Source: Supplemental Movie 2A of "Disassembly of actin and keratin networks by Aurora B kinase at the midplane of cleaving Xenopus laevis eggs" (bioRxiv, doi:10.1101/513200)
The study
The authors use cell-free, actin-intact extract of Xenopus laevis eggs, as well as fixed eggs, to study how the cytoplasm is organised before cytokinesis. They ask what the Chromosomal Passenger Complex (CPC) and its kinase subunit, Aurora B (AURKB), do to the cytoskeleton in and between microtubule asters.

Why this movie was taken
It is the drug-treated reaction, run in parallel with an untreated control. Calcium was added to send the extract into interphase, and beads coated with anti-AURKA antibody were added as microtubule organising centres. The extract contains 40 µM barasertib, a selective AURKB inhibitor. Green is F-actin (Lifeact-GFP); red is the CPC (labelled anti-INCENP antibody). Microtubules are not shown in this movie. One field of a squash about 20 µm thick, wide-field fluorescence, 20x objective, 18-20 °C. The label gives 8-48 min; time zero is when the reaction was squashed and warmed. 30 frames. Scale bar 200 µm.

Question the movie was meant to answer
With AURKB inhibited, how are F-actin and the CPC distributed around and between the organising centres, and does this change over time?

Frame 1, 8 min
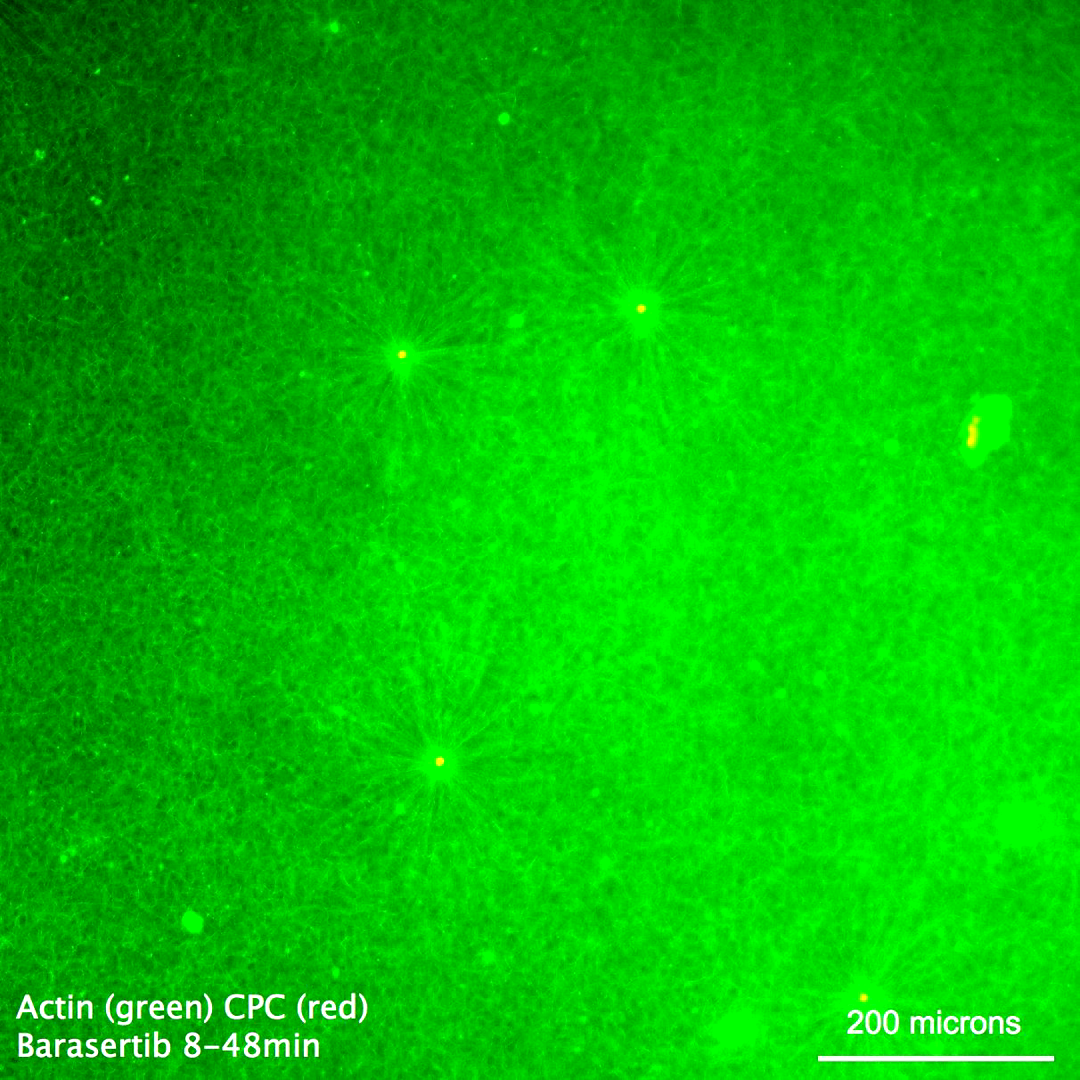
This cell-free egg cytoplasm has been released into interphase and contains an actin network that can assemble and contract, with anti-AURKA beads serving as artificial centrosomes. Each bead nucleates a microtubule aster, unseen here. In untreated extract and zygotes, where neighbouring asters meet, the CPC gathers on antiparallel microtubule overlaps. AURKB activity helps recruit and maintain it there, and the zone marks where a furrow would be specified. Barasertib removes that activity, so the movie asks whether the boundary still acquires CPC and whether F-actin between asters is organised differently without it.

At 8 min, F-actin already fills the extract as a fine, randomly oriented meshwork. Around three beads it is dense at the centre and aligned into radial bundles reaching very roughly 80-100 µm, about as far as the microtubules in the companion tubulin recording of this field. A fourth bead lies near the lower edge. The upper two are only about 200 µm apart, so their asters should be the first to meet, yet F-actin runs between them without an obvious gap. INCENP signal is detectable only at the beads and on one edge of a large bright clump; on beads, it may be labelled antibody binding or bead fluorescence rather than CPC recruitment. The clump is also very bright in the tubulin recording, so it is probably an aggregate or fluorescent debris, not an actin structure. The broad brightness gradient probably reflects illumination or squash thickness, not actin patterning.

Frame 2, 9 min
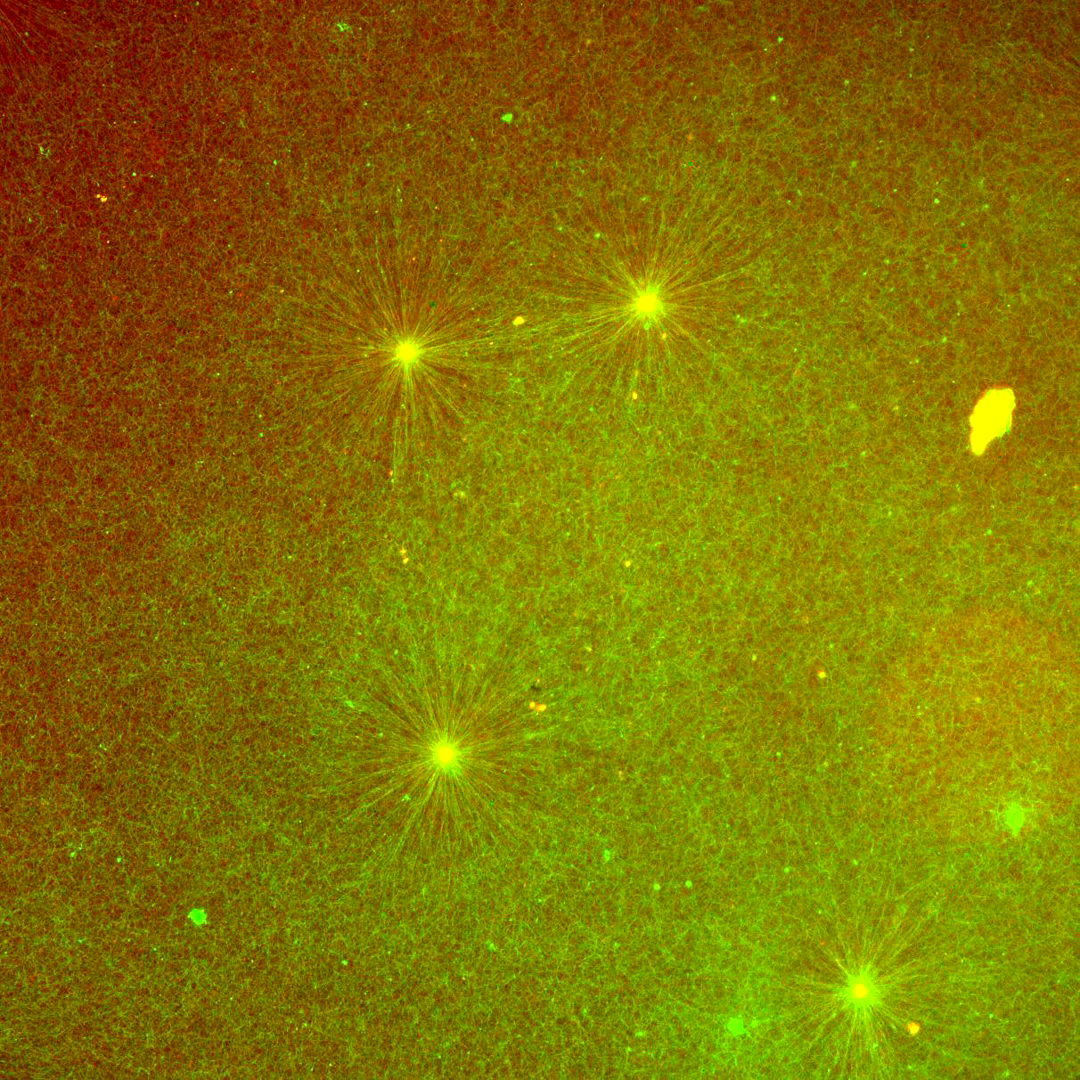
The asters are organising F-actin over a wider radius. Radial bundles now reach roughly 110-130 µm from the beads, the fourth bead has a clear array, and fibres at the upper corners suggest asters beyond the field. Microtubule growth at the tens of µm per minute known from egg extract could account for some of this, but sharper focus and rescaled contrast probably exaggerate it.

The same rescaling means the sudden field-wide INCENP signal is not recruitment: a diffuse pool, probably soluble CPC plus unbound antibody, was likely present but hidden at 8 min.

Bundles from the upper pair now approach or interdigitate midway, yet no INCENP line or F-actin-poor band marks their boundary, and the beads stay about the same distance apart. That fits AURKB inhibition but is too early to be decisive, since a CPC zone needs time to form after asters meet. Faint INCENP along radial fibres could be microtubule-bound CPC or channel bleed-through.

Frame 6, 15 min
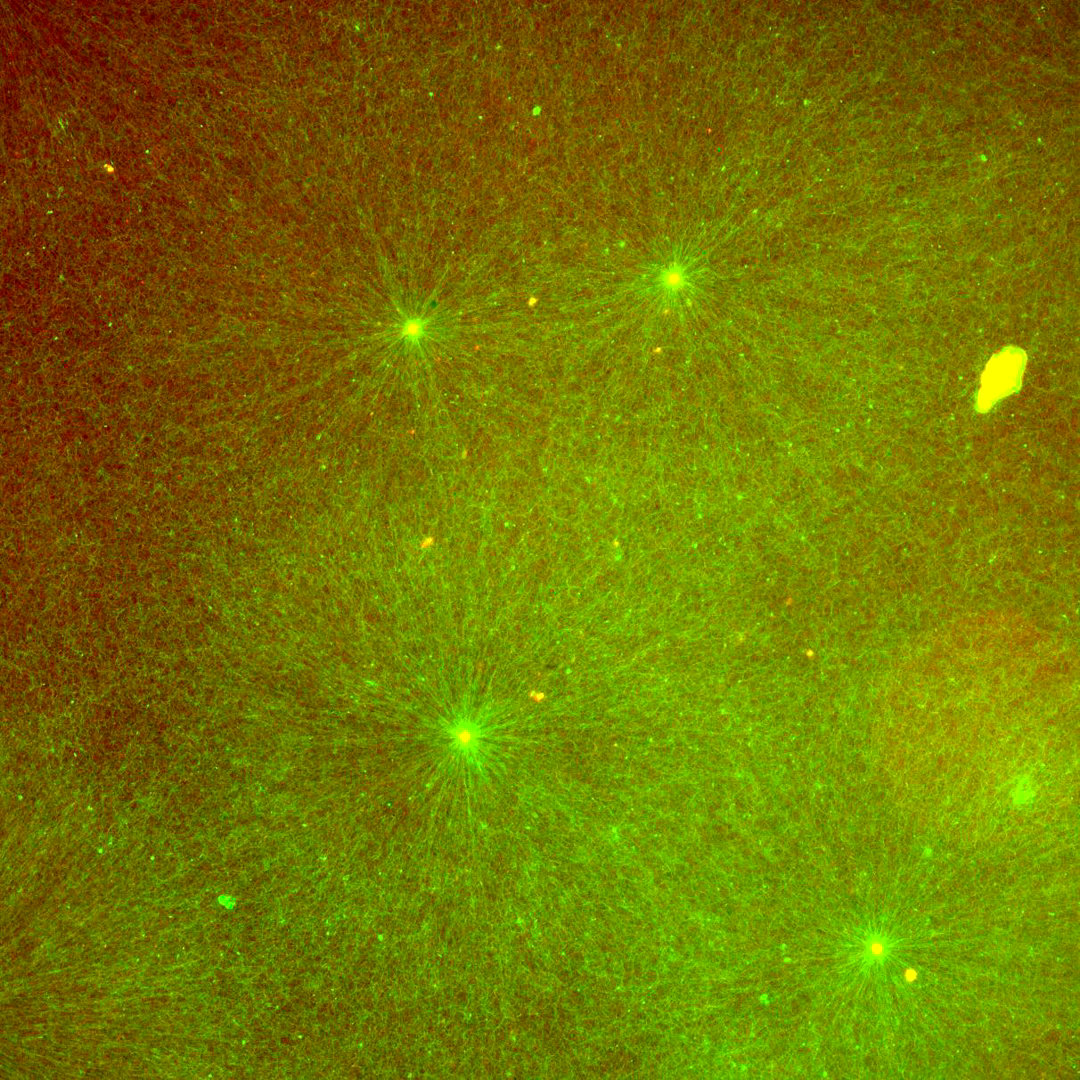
The asters keep expanding and now organise F-actin across most of the space between beads. Around the lower-left bead, radial alignment reaches very roughly 200 µm, and fibres from an aster beyond the field enter the lower-left corner. The actin tufts at the beads peak around 11-12 min, then thin as finer fibres spread outward, so the network is probably being redistributed or turned over along the growing microtubules.

The upper asters have clearly met; in the companion tubulin recording their microtubules overlap by about 12 min. Yet INCENP forms no line between them and F-actin shows no gap. In the parallel untreated reaction, faint INCENP lines appear by 12 min and F-actin is clearly lost along them by 15 min, so here no CPC zone is assembling on the normal schedule.

The bundles bridging this pair become less distinct as the beads separate by roughly 10%, mostly because the upper right bead moves toward the large bright clump. From about 13 min the clump also closes on that bead, by roughly 20 µm, as the aster's edge nears it. Dynein pulling or actomyosin flow could drive this; other pairs do not separate similarly.

INCENP fades along the radial fibres while the actin tufts are still brightening (9-12 min), leaving small bead cores. That argues against simple Lifeact bleed-through; lost microtubule-bound CPC is possible.

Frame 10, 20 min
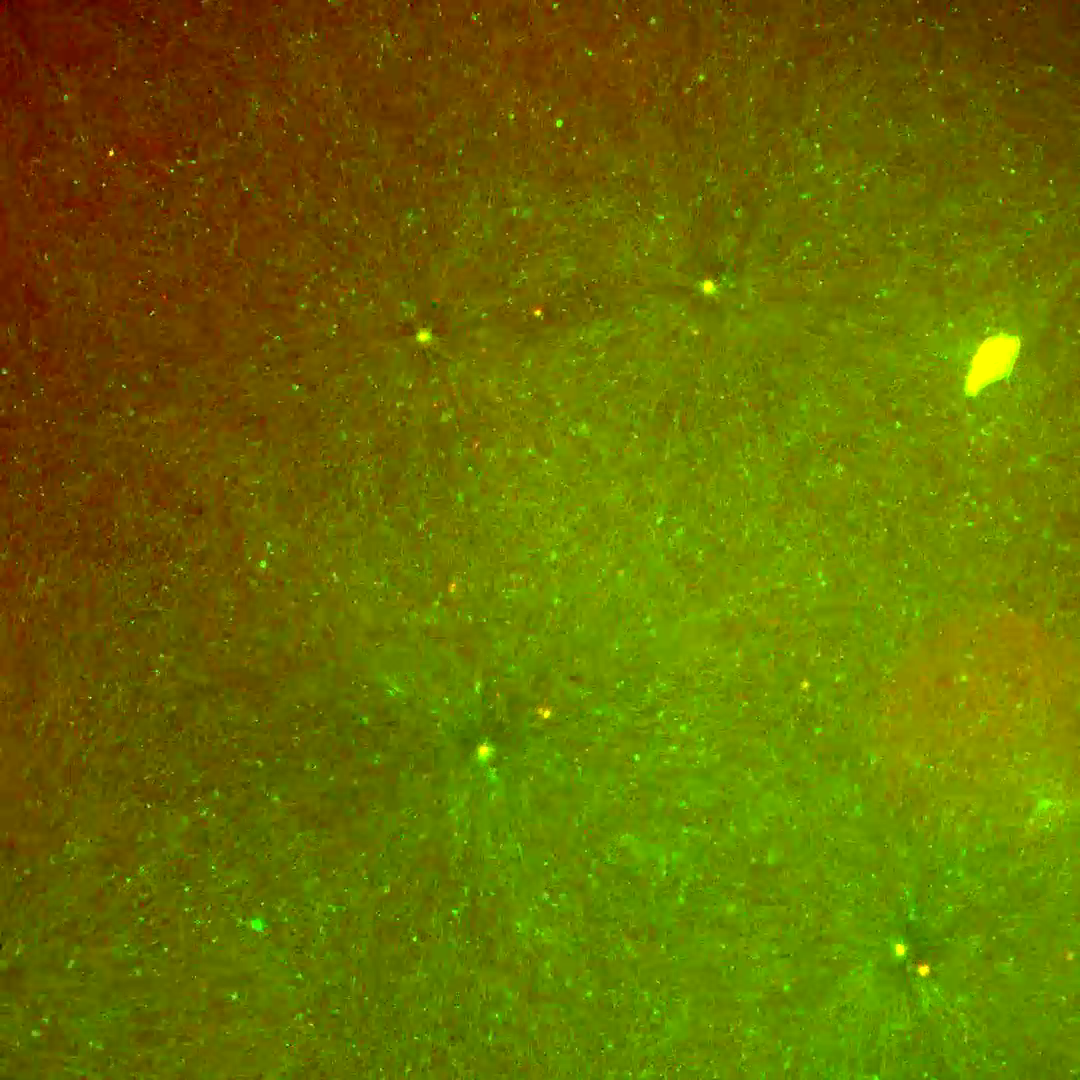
The asters are losing the dense F-actin at their centres. The radial tufts shrink from 16 min onward, and by 20 min the beads sit in small actin-poor halos with only a few remaining bundles and scattered bright puncta. Microtubules are still densest at these centres in the companion tubulin recording, so F-actin clears without the asters falling apart. INCENP is also slightly low around the lower two beads, which hints at crowding by gathered organelles; local disassembly or outward actomyosin flow remain possible. Loss of the fine meshwork across the field is less certain, because image detail degrades at 19-20 min while the diffuse Lifeact signal persists.

The upper beads separate by roughly another 9%, while the lower pair keeps its spacing. Meanwhile the large bright clump closes on the upper right bead by roughly 40 µm, and small particles move about 10-20 µm toward that bead and the two lower ones. Dynein-driven inward transport is the plausible cause: dynein-coated beads in such asters start inward once the aster engulfs them (PMC7759381). Advection by contracting cytoplasm is not excluded.

A faint actin-poor streak now runs along the axis joining the upper pair, not across it as an aster boundary would. INCENP still forms no line there, consistent with AURKB inhibition blocking CPC zone assembly.

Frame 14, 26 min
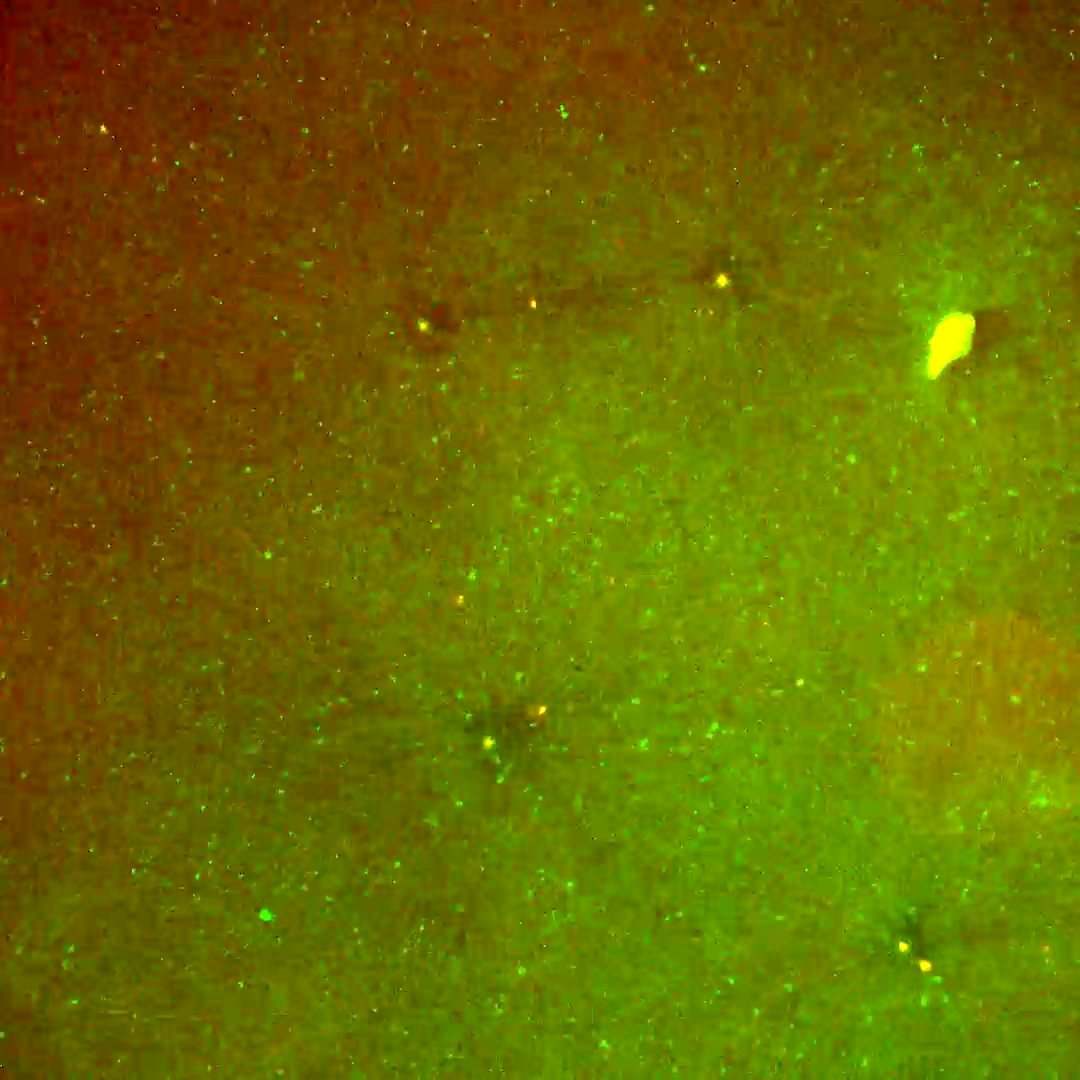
The asters keep clearing F-actin from their centres. The radial tufts are nearly gone, and the actin-poor halos have grown and become lopsided, most clearly between the lower-left bead and its neighbouring particle. INCENP is low there too, and organelle crowding, local disassembly or actomyosin pulling could each contribute. Fine fibres elsewhere remain hard to judge because image detail is still poor.

The actin-poor streak joining the upper beads is more continuous, yet it still runs along their axis and carries no INCENP line. It is therefore not a CPC boundary, which fits continued AURKB inhibition; the companion tubulin recording shows a microtubule-poor gap there. The round INCENP-tinted patch at the right stays fixed while the extract drifts and is far brighter in the tubulin recording, so it is not CPC recruitment.

The upper beads separate by only about 4% more, and the lower pair holds its spacing. The bright clump closes another 50 µm on the upper right bead and, by 25-26 min, trails an actin-poor gap, while F-actin is dense against its leading side. A microtubule bundle in the tubulin recording reaches from that bead toward the clump. Together these suggest it is pulled through the network, perhaps by dynein, rather than simply carried with it, although contraction around the clump could also tear such a gap.

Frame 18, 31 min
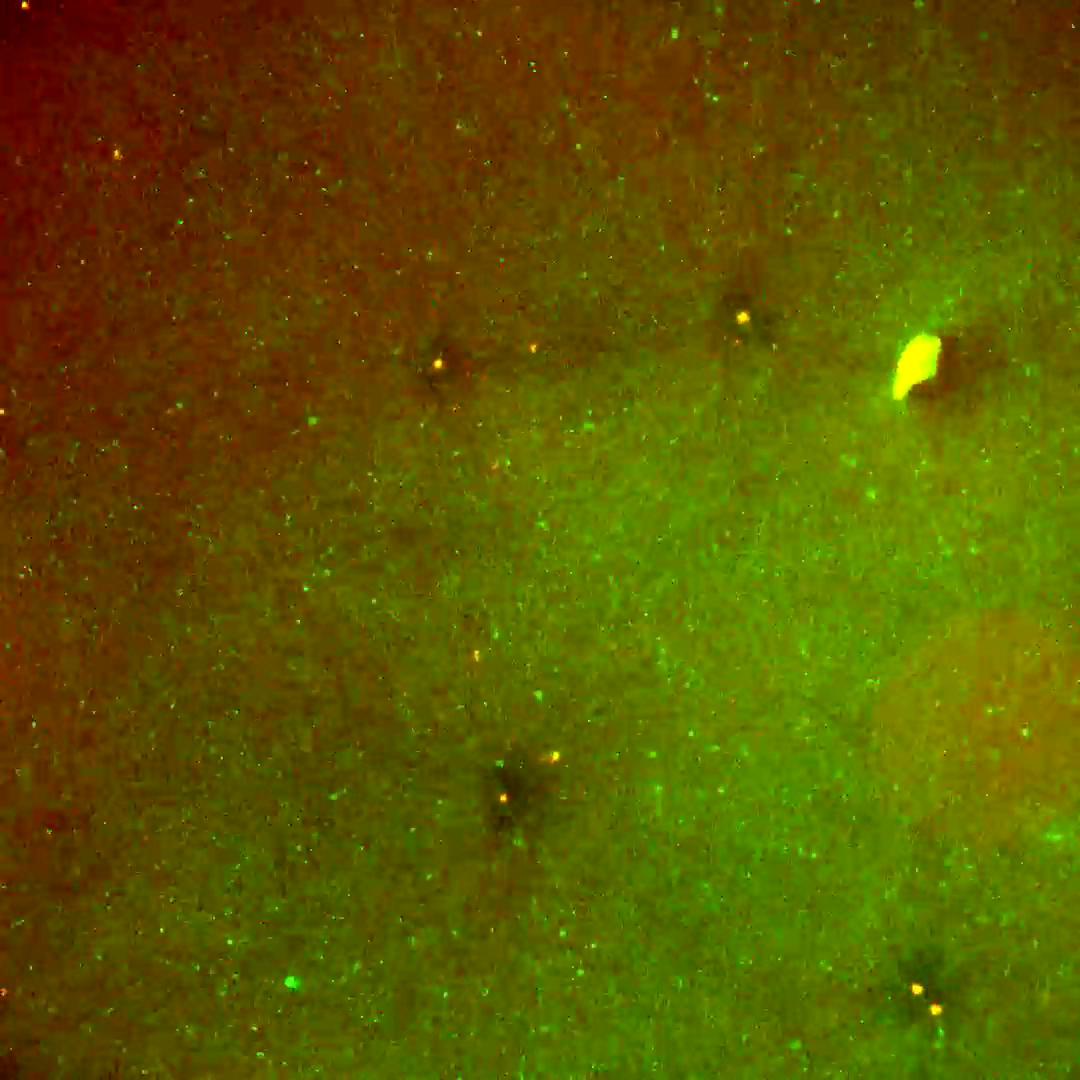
The asters continue to clear F-actin from their centres. The halo around the lower-left bead deepens and broadens, those at the upper right and lower right also grow, and the radial tufts are hard to see. In the companion tubulin recording, holes now open at the same lower centres, where microtubules were dense ten minutes earlier. F-actin, microtubules and INCENP are thus all low there, which favours displacement by gathered organelles over actin-specific disassembly; the ER is known to concentrate around such beads (PMC7759381). The streak joining the upper beads becomes broader and less distinct. INCENP forms no line between any pair, so there is still no sign of CPC zone assembly with AURKB inhibited.

Separation of the upper pair has nearly stopped, at about 2%, and the lower pair holds its spacing. The two left-hand asters move apart by about 4% as the field drifts unevenly, so cytoplasmic flow may account for this.

The bright clump moves against part of that drift, closing another 50 µm or so on the upper right bead while its trailing gap widens. Dynein pulling or local actomyosin contraction could drive it. Small particles near the lower beads, which approached earlier, now hold their distance, as organelles mostly halt once inside an aster (PMC7759381).

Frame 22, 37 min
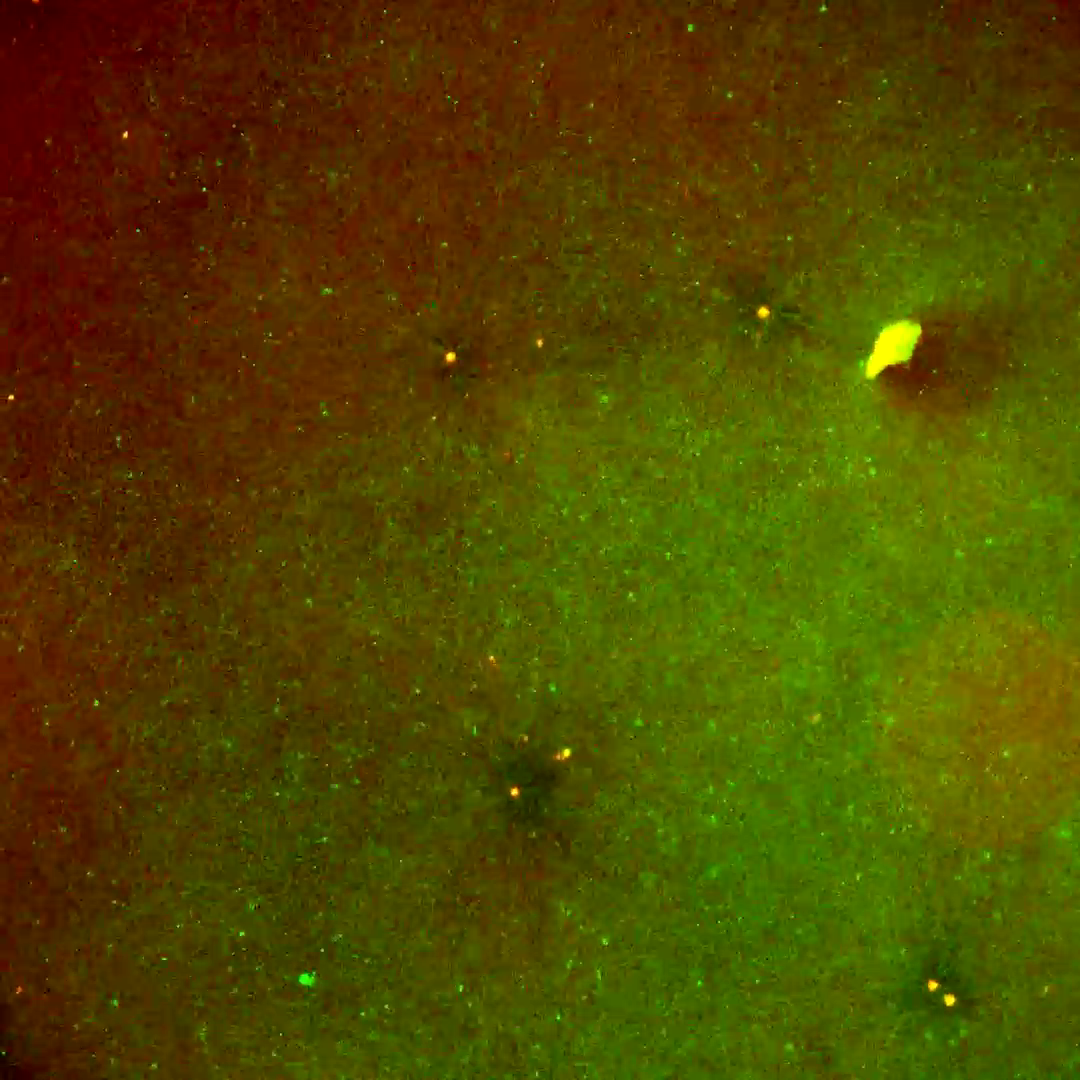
The aster centres stay depleted of F-actin, and the lower-left clearing spreads to one side of the bead, although its contrast next to the beads stops deepening after about 31-34 min. Fine radial strands still cross the halo edges, clearest at the upper right bead. INCENP is also low in the halos, and so are microtubules in the companion tubulin recording, so dynein-gathered organelles may be displacing cytoplasm there, as well as actin being disassembled or pulled away.

INCENP is beginning to lose its uniformity between asters, but in the opposite sense to a CPC zone. It becomes roughly 5-10% dimmer along broad bands between them, where the tubulin recording shows microtubules thinning out. No INCENP line or F-actin-poor boundary appears, long after the upper pair met, consistent with CPC recruitment requiring AURKB activity.

The gap behind the bright clump differs: F-actin is lost but INCENP remains near the level of its surroundings. A dense fan of microtubules lies beside and below this gap, so F-actin, rather than the whole cytoplasm, may be torn or contracted away there. The clump moves against the drift, closing another 40 µm or so on the upper right bead. Dynein pulling or local contraction remain possible; small particles near the left-hand beads approach by less than 10 µm. The upper pair separates by only about 2%, and other spacings hold.

